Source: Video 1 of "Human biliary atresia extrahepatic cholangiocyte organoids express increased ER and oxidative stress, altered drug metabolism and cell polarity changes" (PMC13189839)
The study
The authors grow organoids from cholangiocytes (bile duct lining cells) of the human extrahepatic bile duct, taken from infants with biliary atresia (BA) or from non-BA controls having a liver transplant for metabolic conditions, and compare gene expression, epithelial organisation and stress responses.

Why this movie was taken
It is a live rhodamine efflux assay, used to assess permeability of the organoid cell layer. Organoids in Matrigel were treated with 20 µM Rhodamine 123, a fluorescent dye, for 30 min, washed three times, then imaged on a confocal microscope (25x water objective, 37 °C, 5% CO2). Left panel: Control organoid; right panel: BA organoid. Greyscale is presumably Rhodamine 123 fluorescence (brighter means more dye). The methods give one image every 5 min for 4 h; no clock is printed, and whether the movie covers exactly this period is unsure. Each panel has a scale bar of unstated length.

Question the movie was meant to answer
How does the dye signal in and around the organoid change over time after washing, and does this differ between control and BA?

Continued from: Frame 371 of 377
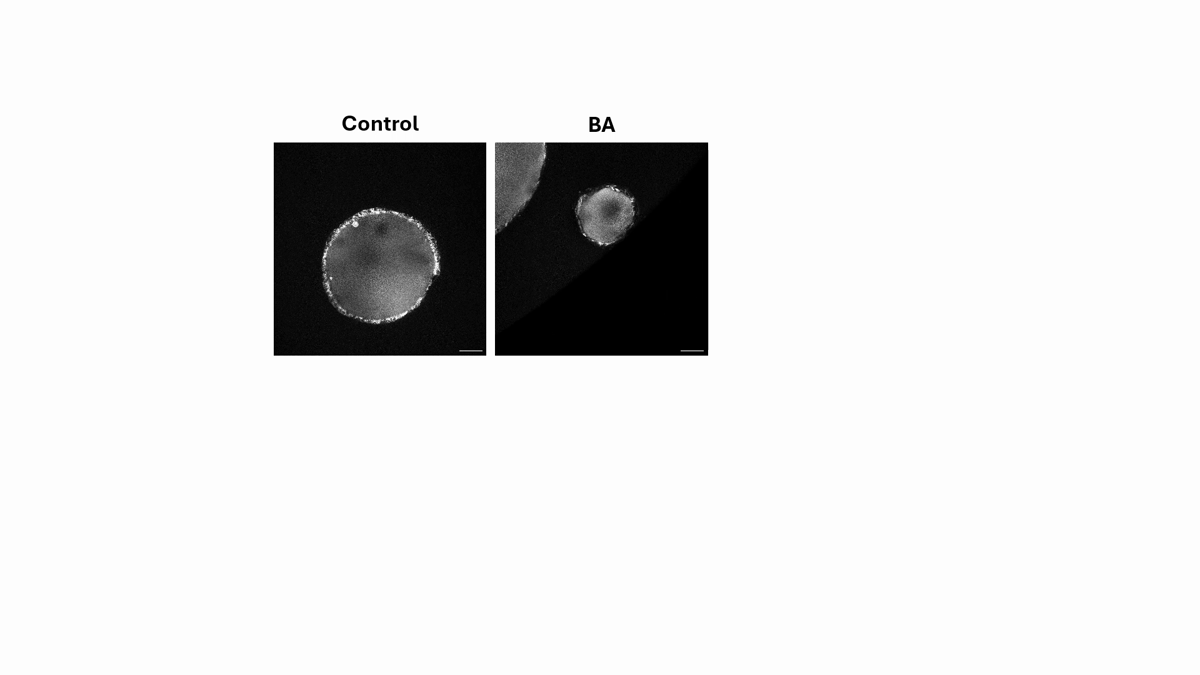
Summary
Cholangiocytes form a hollow epithelial shell that takes up Rhodamine 123 and holds it in the lumen. In other extrahepatic cholangiocyte organoids MDR1 delivers the dye, and verapamil blocks this (PMC7736890); neither pump nor junctions are visible here. The movie holds 62 images, each repeated about six times, so at the stated 5 min per image it spans about 5 h, not 4; the times below use 5 min. At the start, all three lumens hold dye, and the smaller BA organoid is near saturation. At frame 98 (about 1.3 h) it deflates within one image interval and a halo of escaped dye appears in the matrix beside it. It keeps dimming until about frame 153 (2.1 h), mostly after its size has nearly settled, while the halo fades. Its outline ends near half its starting area, which would be about two-thirds of its volume if it shrank evenly. Probably its wall or junctions opened, fluid escaped, and dye then leaked more slowly. From then on its size is nearly stable and its lumen regains almost a third in brightness by the end, while the wall rearranges. The control and larger BA neighbour each dim by about 20% overall, mostly early.

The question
Partly answered. The control's luminal signal falls by about 20%, mainly before frame 98. The smaller BA lumen falls by nearly two-thirds between frames 92 and 153, then slowly recovers in part. The matrix beside it brightens by nearly half at frame 98 and returns to baseline by about 153, while the control's matrix does not, so dye really does escape from this organoid. General bleaching cannot explain that. However, the larger BA neighbour loses no more dye overall than the control, so the movie does not establish a BA-wide permeability difference. Unequal loading, saturation, shrinkage and focal shifts also prevent a quantitative comparison, and this dye's brightness stops tracking concentration above about 5 µM (PMC3314654).

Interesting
1. The BA organoid fails and then stabilises (frames 98 to 214), its lumen brightening without re-inflation. Its epithelium may reseal after rupture, or pumping may outweigh a remaining leak. The collapse and dye escape are clear; resealing is a guess. Imaging ZO-1 and F-actin live, adding a fluorescent dextran outside before and after collapse, and inhibiting MDR1 late would separate these.

2. Two BA organoids in one field differ strongly in starting dye and later stability. Small pancreas and bile-duct-tumour organoids are known to swell and collapse more often than large ones (PMC7903752), so size and luminal pressure might explain this without disease. The difference is certain; its cause is unknown, and two organoids are few. Many size-matched organoids could be scored for MDR1 and collapse, with swelling varied by forskolin or a CFTR inhibitor.

3. BA wall puncta coarsen after collapse (frame 214), then become finer (frames 311 to 371), while the control's wall and its inner rounded body brighten late. Organelles may cluster and disperse as cells remodel, or cells may be stressed. Confidence is low because focus probably shifts. Z-stacks with mitochondrial, membrane and death markers would test this.

